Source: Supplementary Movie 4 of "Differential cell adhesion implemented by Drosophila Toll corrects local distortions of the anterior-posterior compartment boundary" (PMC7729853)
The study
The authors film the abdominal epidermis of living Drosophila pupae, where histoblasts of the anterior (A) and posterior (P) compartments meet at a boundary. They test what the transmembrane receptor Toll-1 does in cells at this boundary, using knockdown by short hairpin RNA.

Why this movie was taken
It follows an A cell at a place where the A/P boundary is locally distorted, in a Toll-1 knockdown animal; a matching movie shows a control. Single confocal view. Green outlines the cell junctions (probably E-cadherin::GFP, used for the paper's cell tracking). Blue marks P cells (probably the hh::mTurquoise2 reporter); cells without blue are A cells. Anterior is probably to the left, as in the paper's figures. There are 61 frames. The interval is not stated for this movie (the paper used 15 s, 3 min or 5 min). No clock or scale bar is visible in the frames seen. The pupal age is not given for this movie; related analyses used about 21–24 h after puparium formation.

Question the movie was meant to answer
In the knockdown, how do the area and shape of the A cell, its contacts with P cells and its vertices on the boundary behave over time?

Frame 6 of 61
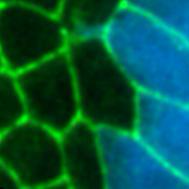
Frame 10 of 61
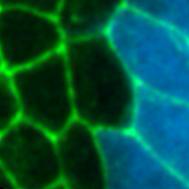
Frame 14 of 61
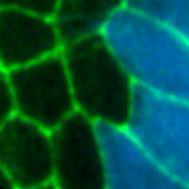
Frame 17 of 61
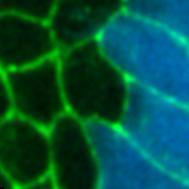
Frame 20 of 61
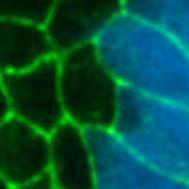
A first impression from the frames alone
P-cell overlaps start at A-A-P vertices and follow A-A contacts. Seen: hh marker extends from the upper A-A-P vertex along or over the upper A-A contact (4-8), into the upper A neighbour near that vertex (33-40), and along the lower A-A contact (about 44-50). No comparable tongue is seen crossing the middle of a heterotypic contact. Two episodes overlap contraction and the third a prolonged small state. Inference: vertices may be weak points or guidance sites where P cells probe between A cells, outside the junctional plane, without exchanging neighbours. Hedgehog-carrying protrusions are known in the abdominal epidermis, so a signalling role is possible but not shown.

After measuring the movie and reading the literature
One P-cell corner briefly reaches into A territory
At one of five corners examined where posterior and anterior cells meet, the posterior cell's marker twice spread 1.3–1.7 µm into an anterior neighbour for one to two minutes, but only the first spread followed the anterior–anterior contact, and the control cell showed similar-sized overlap across its flank instead.

The idea needs depth data, a P-membrane label and many vertices; none exists here, and the one available control speaks against it. Only 1 of 3 episodes, at 1 of 5 A-A-P vertices in two movies, fits the first reader's description.

I segmented the cells, normalised blue in each frame, and measured it inside A territory. In frames 4–8 blue spreads from the upper A-A-P vertex along the upper A–A contact, on the upper neighbour's side, reaching 1.6–1.7 µm before withdrawing. A reference A–A contact stays dark, so bleed-through does not explain it. Matching my area traces to Supp. Fig. 6g gives 15 s per frame (the match is imperfect near 9–10 min), so the event lasts little more than a minute.

The second episode (33–40) again enters the upper neighbour, up to 1.3 µm, but leaves the A–A contact, its centroid about 1 µm away, and runs mainly while the central cell re-expands. The third (about 43–51) is a faint rise to 0.14 of P brightness that accompanies a rise along the neighbouring A–P contact; tilt or blur suffices. Tongue size shows no relation to the central cell's pulsing (p=0.32).

The upper corner shows overlap in most frames, so both events are surges of a standing overlap by one sharply pointed P cell. Flank overlap also occurs: at frames 10 and 28 blue near A-P-P vertices exceeds that near A-A-P vertices even in this movie. In the control the strongest overlap, up to 1.8 µm, crosses the flank of the central A cell, and A-A-P vertices have least blue. A tongue like the first would have been seen there; one like the second might not. Flank spill follows central-cell area at 3 of 3 knockdown contacts but only 1 of 3 control contacts, so membrane tilt with pulsing is a partial explanation at best.

Seen: transient blue overlap outside the P outline. Untested: depth, active protrusion, vertex guidance, signalling, Toll-1 dependence. My best account is overlap of cell bodies beyond the junctions, with one episode that looks protrusive. Dynamic P protrusions into A territory are already known in abdominal histoblasts (PMC5565369); what is left as new is one path from a vertex. I found no description of this overlap in the source text searched; Supp. Fig. 6g shows a faint unmarked haze at the same corner.

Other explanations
1. Active P protrusion at the corner (compatible with the best account): for, fast narrow extension and retraction in frames 4–8, and P histoblast filopodia are known (PMC5565369). Against, standing overlap, episode 2 broad, no membrane or actin label. About 50% for episode 1 alone.
2. Vertices as weak points or guides: for, episode 1's origin and path; in the knockdown the A-A-P shell is higher than mid-contact (median 0.142 vs 0.092). Against, 1 of 5 vertices and 1 of 3 episodes; the A-P-P shell exceeds A-A-P at frames 10 and 28; the control order is reversed (A-A-P 0.111, mid 0.207, A-P-P 0.241); a sharp P corner raises blue there by geometry. About 7%.
3. Focus, blur, bleed-through or bleaching: under 5% for episode 1 (reference contact dark, change local); about 30% that episode 3 is only tilt or blur.
4. Hh-carrying protrusion: the marker is an hh-locus mTurquoise2 insertion that fills P cells; delivery is untestable.
5. Coupling to the central cell's contraction: not detected (p=0.32). Coupling to cell 2's own area: not detected (rho -0.26, p=0.22), but cell 2 is cut by the frame.
6. Consequence of Toll-1 loss: one animal each, cannot tell.

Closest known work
Nearest opened: PMC5565369 (passages). P and A abdominal histoblasts emit dynamic filopodia across the A/P border (about 30 h APF, actin marker), with Hh cytonemes mainly basal; it cites Bischoff et al. 2013 (not opened) for P protrusions reaching A cells. Same: tissue, source cells, direction, minutes-scale dynamics. Different: no vertex mapping in the passages read, no Toll-1 knockdown. Left as new: one episode running from an A-A-P vertex along an A–A contact.
PMC8362982 (opened at passages): histoblast cytoneme lengths and dynamics; no vertex origin in the passages read.
PMC8335404 (opened at passages): histoblast filopodia and lamellipodia with microtubules; no vertex origin in the passages returned.
Abstracts only: PMC6037471 (vertex sliding in germband), PMC6894751 (Sidekick at tricellular adherens junctions), PMC5454455 (apicobasal Rac gradient sets protrusion form).
PMC7729853 is the source (passages).

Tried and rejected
First watershed split the central cell (labels 7 and 12); merged before measuring. The vertex-versus-mid shell comparison pools P-corner geometry with real tongues, so it is not proof of origin; it also points opposite ways in the two movies. Half-level position failed in many frames; mean spill was used instead. Coupling to central-cell area or its rate of change, and to visible cell-2 area: not found. Sensitivity check: the main movie at control pixel size with added noise still shows episode 1 (1.4–1.6 µm, frames 5–7) and episode 2 (1.2–1.4 µm), but noise also lifts non-episode frames to 1.0–1.3 µm, so only episode 1's absence in the control is informative. Junction gap: not supported, green on the upper contact relative to the reference was 1.06–1.26 in frames 4–8.

